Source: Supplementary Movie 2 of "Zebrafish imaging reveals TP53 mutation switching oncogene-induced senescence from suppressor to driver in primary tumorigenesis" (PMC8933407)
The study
The authors use zebrafish larval skin as a model epithelium. They inject UAS plasmids into krt4p:gal4 embryos so that scattered skin cells carry an oncogenic mutation while surrounded by normal cells, then follow what these cells and their neighbours do.

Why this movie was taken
It is part of the basic description of cells expressing RasG12V alone. It shows the head region of a living larva 1 day after fertilisation, Tg(krt4p:gal4; UAS:EGFP). Red (mKO2) marks RasG12V cells; green (EGFP) marks skin; overlap looks yellow-orange. The grey background appears to be transmitted light. Left: overview with a white box; right: apparently the boxed area enlarged. Scale bars: 100 µm (labelled on the left; the right bar is unlabelled). Fluorescence stereomicroscope, larva in methylcellulose, 28 °C. The methods give 5 min intervals for about 30 min, but the file has about 23 distinct images, so the timing is unsure; no clock is printed.

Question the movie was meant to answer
How do individual RasG12V cells behave over time, in shape and position, relative to the surrounding skin?

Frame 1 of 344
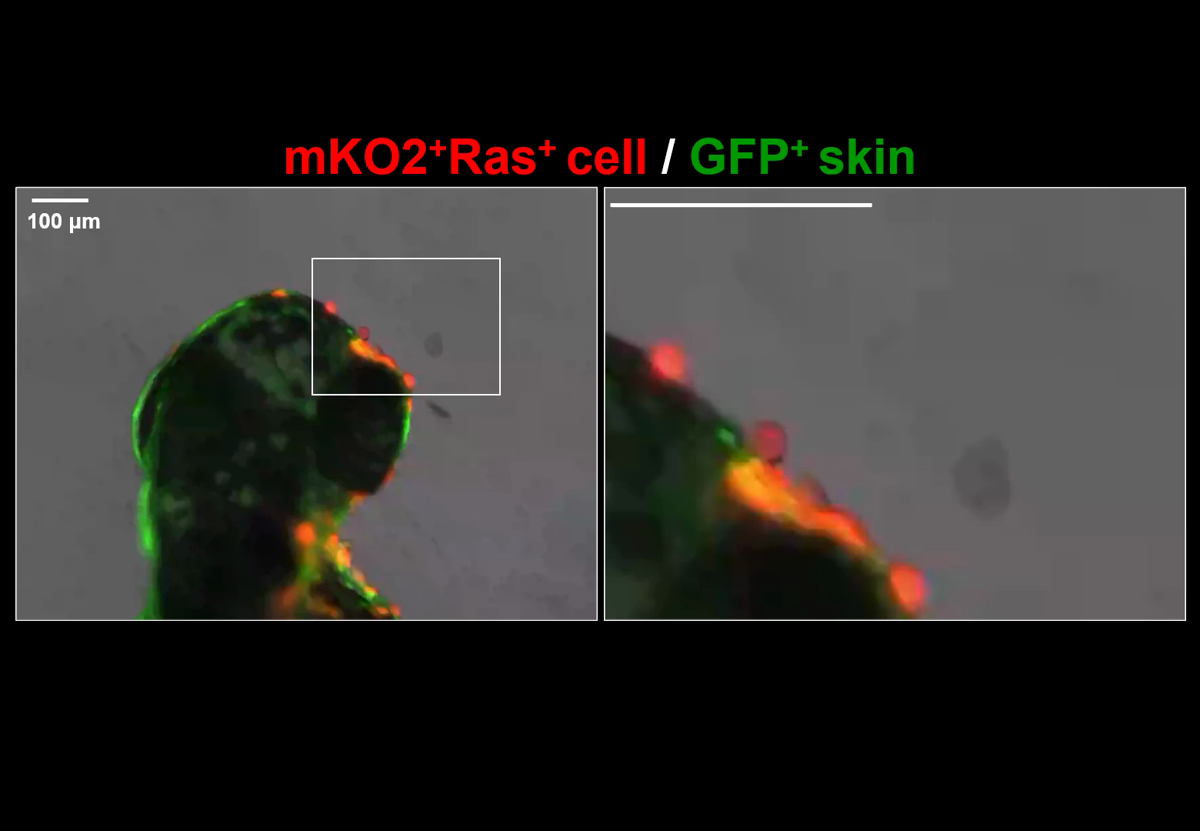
The system is the skin of a 1-day-old zebrafish larva, at this stage a thin epithelium with a flat outer periderm over a basal layer. In normal skin, cadherin junctions and tight junctions hold the periderm cells together as a sealed barrier, and the sheet stays intact as cells divide or are lost. Here the krt4 promoter drives Gal4, which switches on EGFP across the skin and, in scattered cells that took up the plasmid, mKO2-marked RasG12V. This Ras is locked in its active state and signals continuously to pathways such as ERK and PI3K, which can alter adhesion, cortical tension and growth. The movie asks whether such cells stay in the sheet or change shape and position among normal neighbours.

The RasG12V cells already differ from one another. Along the head contour, seen edge-on, one mKO2/EGFP-positive patch lies flat and elongated, still integrated in the skin. Nearby mKO2-positive cells are rounded and bulge outward, and one sphere, roughly 20 µm across, sits almost clear of the surface on a narrow base. That looks like apical extrusion in progress, but a single frame cannot exclude mitotic rounding, a dying cell or a cell already detached and resting there.

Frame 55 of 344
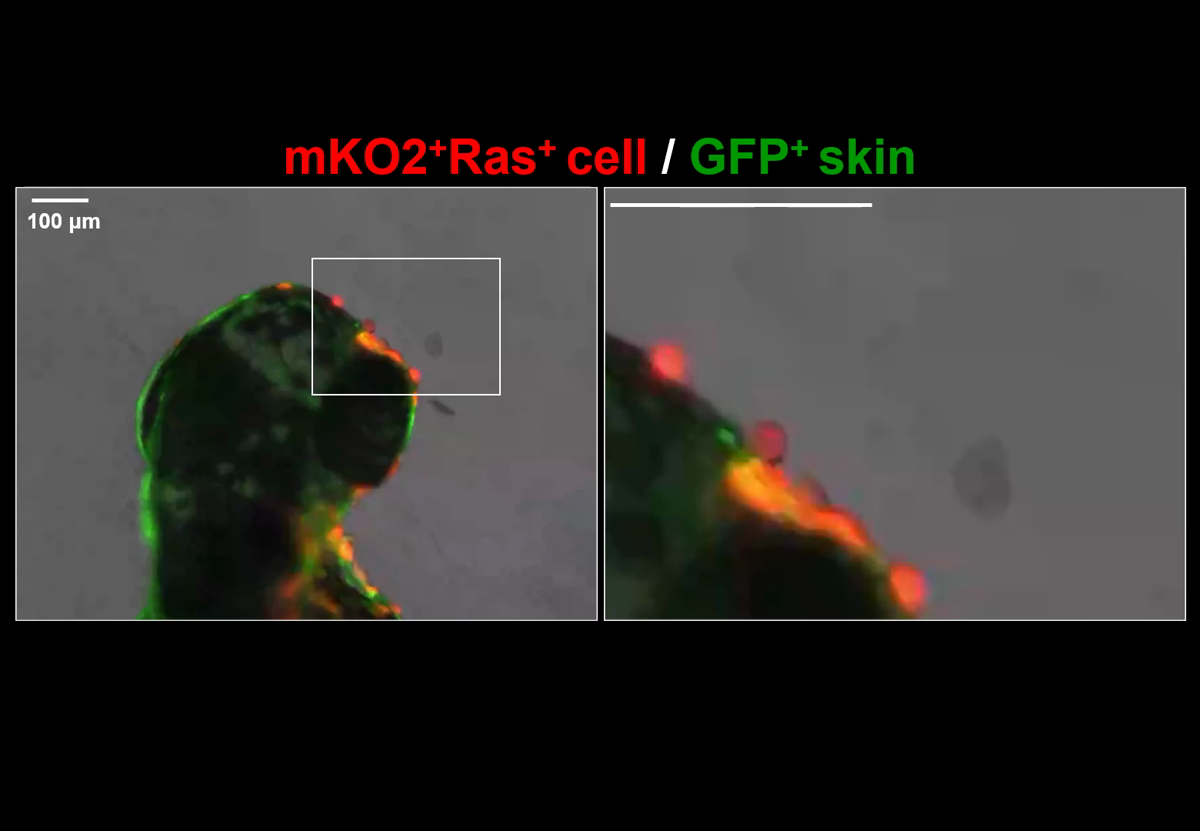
A strongly mKO2-positive RasG12V cell under the head, near the yolk, fades from view. It begins as a bright, rounded body, falls to roughly half its signal in one step and to about a sixth in the next, leaving mostly EGFP-positive skin in its place. The neighbouring RasG12V cells stay bright, so general bleaching is unlikely. No body is seen coming off the surface, so this cannot be called shedding: lysis, movement out of focus as the head drifts, or extrusion inward would look similar. In zebrafish periderm, KRas-V12 cells do extrude both outward and inward (PMC8664939).

Along the head contour, the RasG12V cells stay put. The head shifts by roughly 15 µm while a particle in the surrounding medium stays still, and the sphere and its bulging neighbours travel with the head. The sphere is therefore still held by the skin, which makes a loosely resting, fully detached cell less likely. The enlarged view still holds the first image, so it cannot settle fine shape changes.

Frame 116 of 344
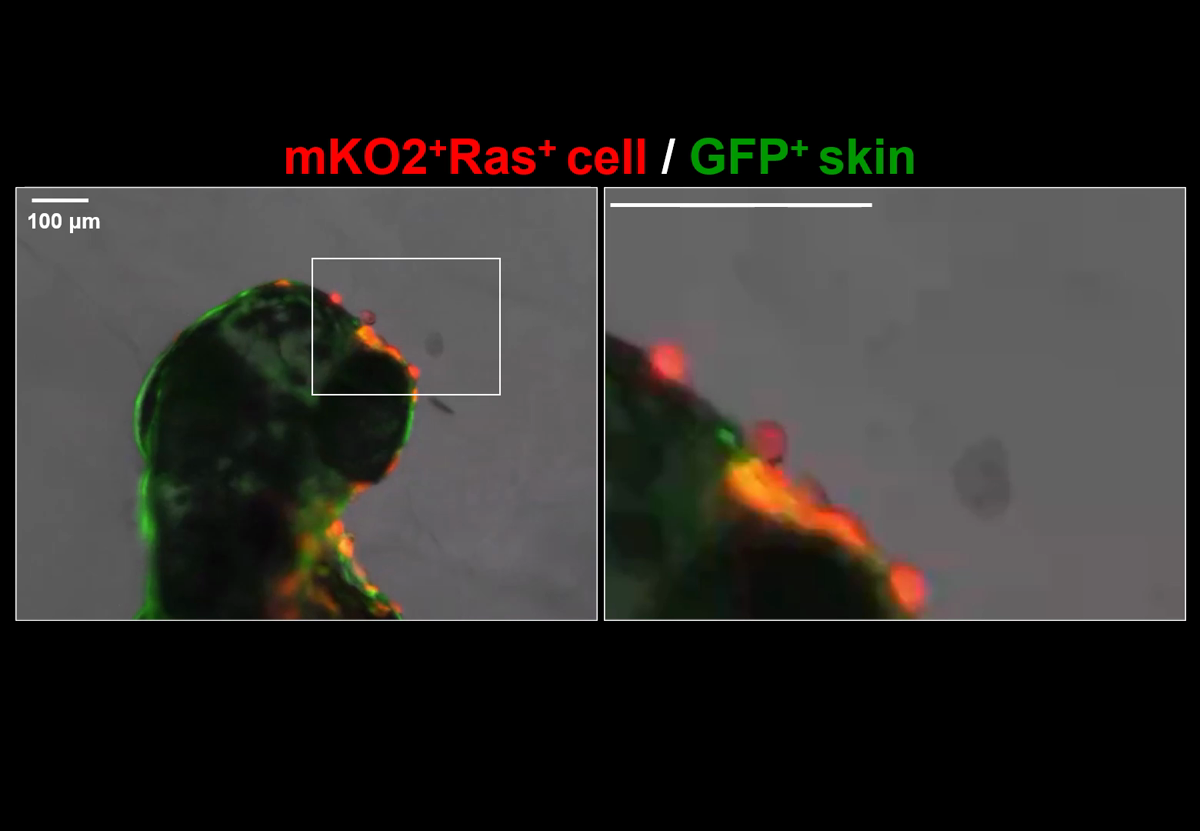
The rounded RasG12V sphere on the head is lifting outward from the skin, which favours apical extrusion over a cell simply sitting there rounded. Measured against its bulging neighbours, its outer edge moves out by roughly 8-10 µm but its centre by only about 5 µm, because its outline also widens from about 23 to 27 µm. It may be swelling or spreading as it lifts, or showing a sharper rim. At first it only travels with the drifting head; the lift appears in one step between successive images, probably about 5 min apart. Whole-head drift cannot explain it, because the neighbours keep their spacing.

Its mKO2 signal falls by about 30% in this interval while its neighbours stay bright and its outline sharpens, so defocus is a poor explanation; the same signal spread over a wider cell, loss of contents, or turning in the light could each contribute. In other epithelia, loosened junctions and actomyosin contraction in the cell or its neighbours drive this step. Neither is labelled here, and a remaining base of contact cannot be excluded.

The bulging neighbours and flat patch show no clear change, so RasG12V cells do not leave together. The enlarged view still shows the earlier arrangement, so its lack of change is not evidence that the cells are stable.

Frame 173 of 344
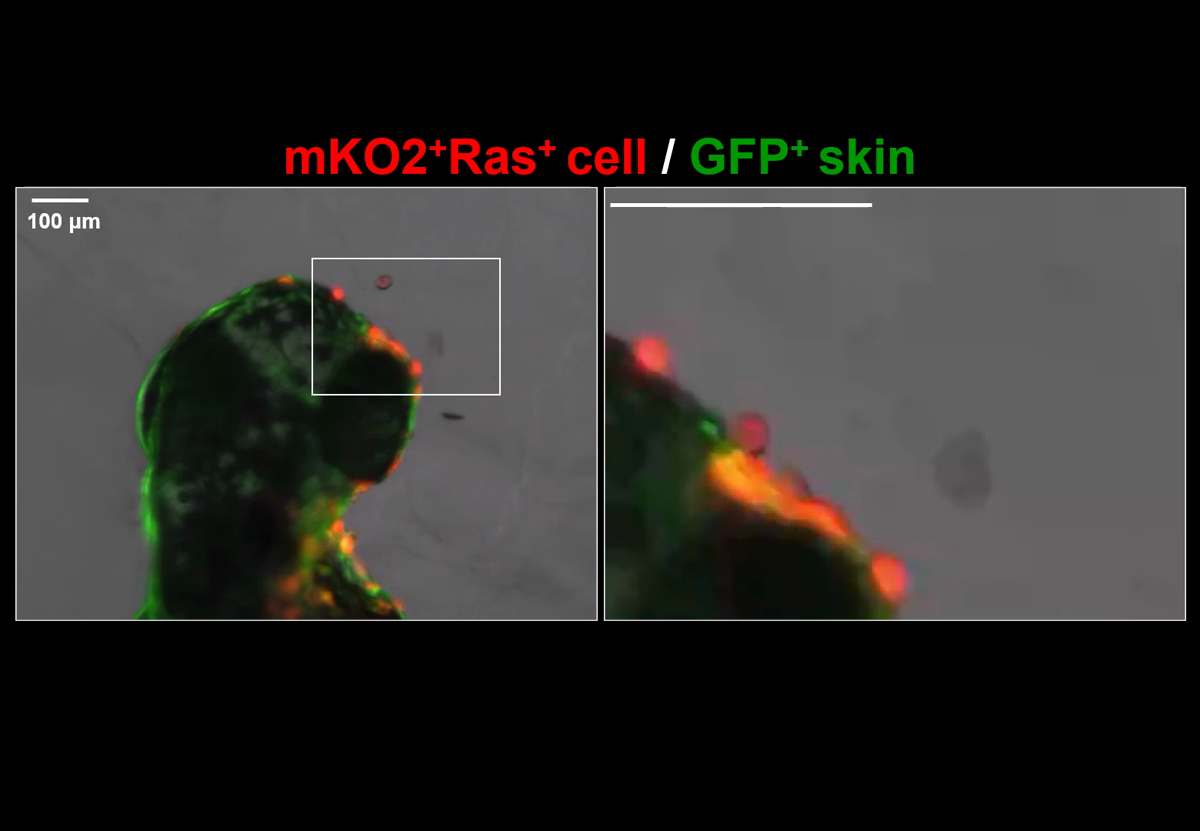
The rounded RasG12V cell has now left the epithelium, completing the outward movement seen earlier. It stays raised on the skin in one image; in the next it lies roughly 60-70 µm off the head contour, several cell diameters away with no visible tether. The release therefore falls within a single sampling interval, probably about 5 min, and its speed is unknown. The last hold was probably a narrow adhesive base; once it gave way, drift in the medium could have carried the cell off. A nearby rod-shaped particle moves by nearly 30 µm and turns in the same step, so the distance need not reflect the force of extrusion.

The shed cell keeps a rounded outline and weak mKO2 signal, so it has not simply burst, but its viability is unknown. The skin beneath shows no obvious gap; in other epithelia neighbours close under a departing cell, though junctions are not visible here. The bulging neighbours and flat patch remain attached, so this cell leaves alone. A small round body with a trace of mKO2 also appears on the EGFP-positive skin over the eye, but tilt or focus changes in the same step and may only have revealed it. The enlarged view still shows the first cell attached, so it lags the overview.

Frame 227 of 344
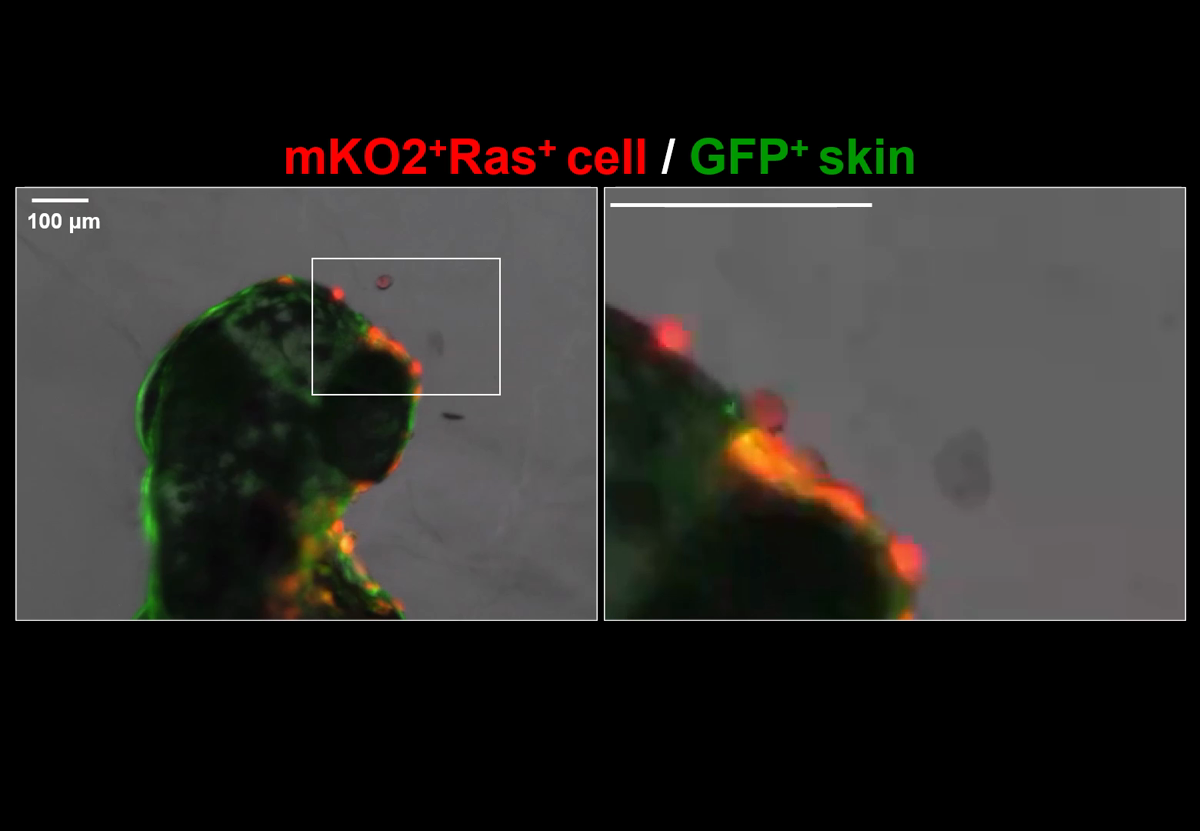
The RasG12V sphere dims modestly while the skin still holds it, so some change in the cell may begin before release. The overview is static, with the shed cell still off the head. The enlarged view has now started to move and shows the sphere attached, so it is replaying the earlier sequence magnified, not showing a second extrusion.

The head shifts slightly, then by roughly 15 µm, while a particle in the medium stays put. The sphere, its rounded neighbours and the flat mKO2/EGFP-positive patch move together, with the sphere's distance from the patch essentially unchanged, which supports a lasting adhesive base. The sphere loses only about a sixth of its mKO2 brightness, and its outline becomes slightly wider, while its neighbours stay bright, arguing against general bleaching. Slight swelling, leakage or a focus change could each explain this, and no death marker is present. Ragged outer edges that appear briefly on all the cells after the first head shift are imaging residue, not blebs. A second, very faint bulge on the patch persists; it may be another rounded cell or a bleb.

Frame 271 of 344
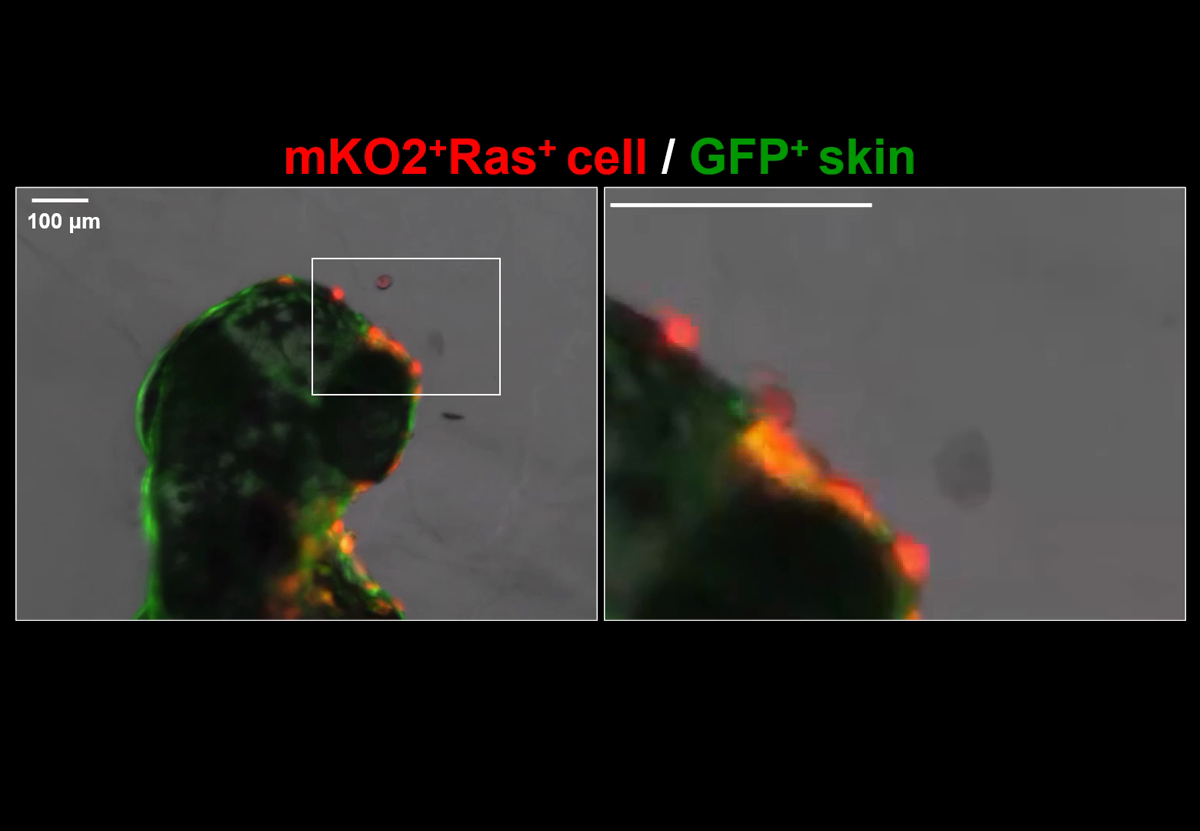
The RasG12V sphere is still held at its base by the skin, but its outer side now shows a first sign of change. In the magnified replay, the head shifts by only about 5 µm, and the sphere, its bright neighbours and the mKO2/EGFP-positive patch shift with it. The sphere's rim keeps its place against the patch, but a faint second mKO2 arc now appears roughly 10 µm farther out, about as far as the outer edge rose in the overview.

The arc could be the same cell caught moving between the fluorescence and transmitted exposures, or two time points blended together. Compression residue is a further possibility, because every cell briefly showed doubled edges after an earlier head shift; here the anchored neighbours show at most slight blocky edges and no comparable arc. A membrane bleb or material leaking from a damaged cell is also possible, so this is not evidence of division or of a second cell leaving. The sphere does not dim further in this step, so the images give no sign of progressive loss of contents just before the lift. The neighbours stay bright and attached. The overview is unchanged, with the shed cell still off the head.

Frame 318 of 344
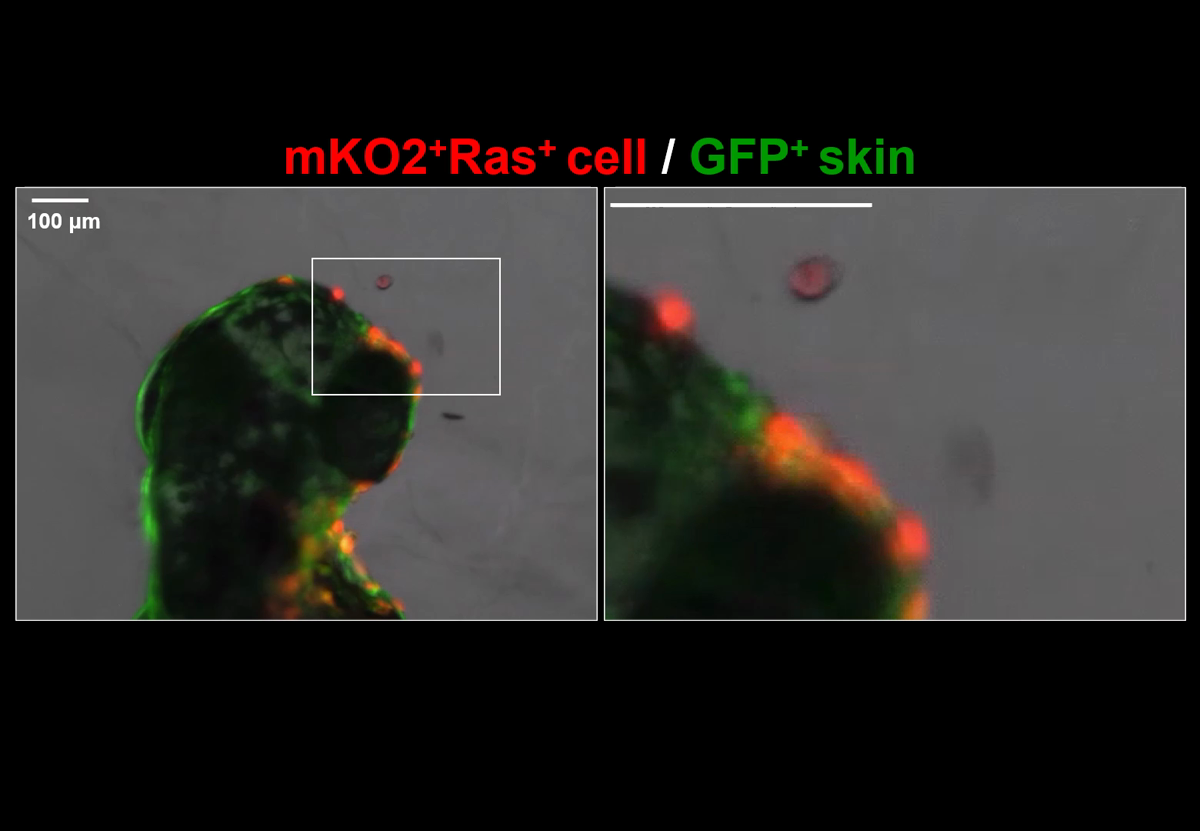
The RasG12V sphere finishes leaving the skin: one image shows it lifted to a minimal contact, and the next shows it completely off. This is the magnified replay of the shedding already seen in the overview, not a second event. The cell's outer edge rises by roughly 8-10 µm against its anchored neighbours, and the cell is now paler, sharply rimmed and wider, about 27 µm across. It then appears roughly 65 µm off the head with no visible tether. The raised state is a single time point held on screen, so it shows a partly detached stage but not a pause. The faint outer arc noted earlier lies near this raised position, so it was probably the same cell caught mid-move rather than a bleb or leaked material. The mKO2 signal is now about half its starting level, most of the fall coming with the lift; spreading over a wider outline may account for part of it.

The skin left behind shows no visible gap. In the last image the end of the patch nearest the release site looks rounder, with less EGFP overlap, and EGFP-positive skin beside it is brighter, while EGFP along the far side of the head is not. Neighbours may be covering the site, or a remaining RasG12V cell may be rounding, but the head and nearby debris also change focus, so tilt could explain both. The other bright RasG12V cells stay attached.

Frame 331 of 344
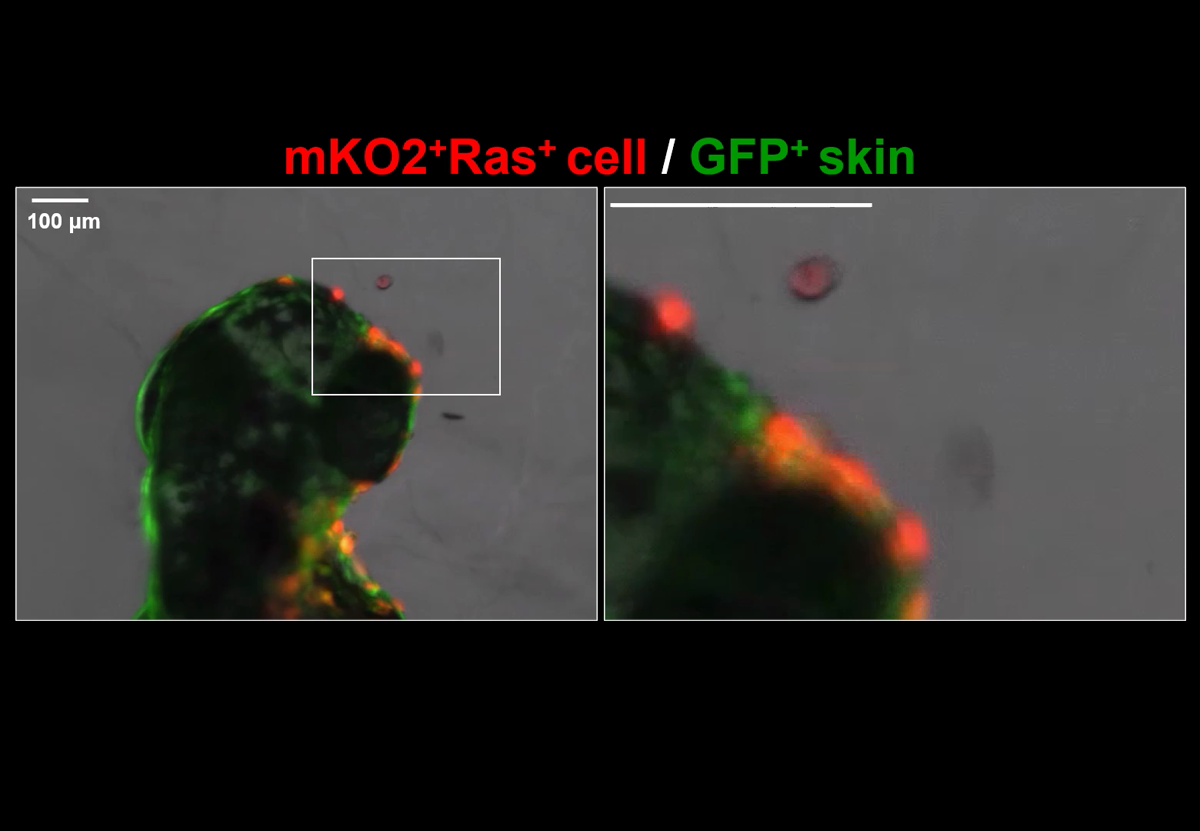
The skin and its RasG12V cells show no visible change over this interval. The shed cell, the attached mKO2-positive cells and the EGFP-positive skin all keep the same shape and place, and even the debris in the medium is still. This is probably the last time point being held, so it does not show that the remaining RasG12V cells have become stable or that the release site has finished sealing.

The movie therefore ends with one RasG12V cell clearly shed outward from the head skin, still a compact body with weak mKO2 signal, while neighbours carrying the same oncogene stay attached, some rounded and some flat. RasG12V evidently does not make every cell leave at once; differences in Ras level, adhesion or local tension could explain this, but none is measured here. Whether the shed cell was pushed out alive or was already dying also remains open.

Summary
Zebrafish head skin at 1 day is a thin sheet held together by junctions. A scattered minority of its cells express mKO2-marked RasG12V, whose constant signalling can alter adhesion and tension. At frame 1, some RasG12V cells lie flat while others round up; one paler sphere, about 21 µm across, sits on the surface. Near the yolk, another bright cell fades in two steps by frame 55; its fate is uncertain. The sphere first travels with the drifting head, so the skin still holds it. By frame 116 it has lifted, its outer edge by 8-10 µm and its centre by about 5 µm, then lies about 65 µm away, without a visible tether, by frame 173. The enlarged view replays this event: modest dimming by frame 227, an outer arc at 271, release by 318. The overview is a held image thereafter, and other rounded and flat RasG12V cells remain attached at frame 331. The movie holds only six time points, each shown for many frames; at the stated 5 min interval they span about 25 min. Apical extrusion fits; its mechanism is unseen.

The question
The movie answers partly. Individual RasG12V cells behave differently: one rounded cell lifts and leaves outward, while rounded neighbours and a flat mKO2/EGFP-positive patch stay in place. Overview frames 1, 116 and 173 show attachment, lifting and release; enlarged frames 227, 271, 318 and 331 show the same event in detail, so it counts once. The departing cell was already round at frame 1, so its change from flat to round was not recorded; the study's companion movie shows another RasG12V cell rounding while it stays bright and in place. In other work, KRas-V12 but not a membrane-EGFP control made zebrafish periderm cells extrude or form masses (PMC8664939). With one clear departure, no control cells in this movie, and no junction or death marker, the movie cannot show how often this happens, whether RasG12V causes it, or whether the cell left alive.

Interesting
First, the RasG12V sphere loses about a sixth of its mKO2 brightness while still held (enlarged frames 1 to 227) and about half by the end, most of it with the lift, while its neighbours stay bright. Its outline widens from about 21 to 27 µm, so it may swell or spread rather than shrink as in classic apoptosis; dilution could explain part of the fading and leakage the rest. Confidence is moderate for the fading, low for the widening, since a sharper rim could add to it, and low for the cause. Test with a membrane-impermeant dye, a caspase reporter and confocal volume imaging.

Second, the sphere is caught lifted but still touching, one time point before it is gone, suggesting a last adhesive base. Whether it paused there cannot be told. Confidence is moderate for the lifted stage, low for the mechanism, because images are probably 5 min apart and drift could carry it off. Test with fast imaging of E-cadherin and myosin reporters, and with junction or contractility perturbation.

Third, in the last time point (318 to 331) the patch end nearest the release site looks rounder, and EGFP-positive skin beside it is brighter, while the far side of the head is not. Neighbours may be closing the site, or another RasG12V cell rounding. Confidence is low, since tilt or focus could explain it. Test with membrane-labelled 3D imaging of neighbours, beside cells expressing mKO2 alone.

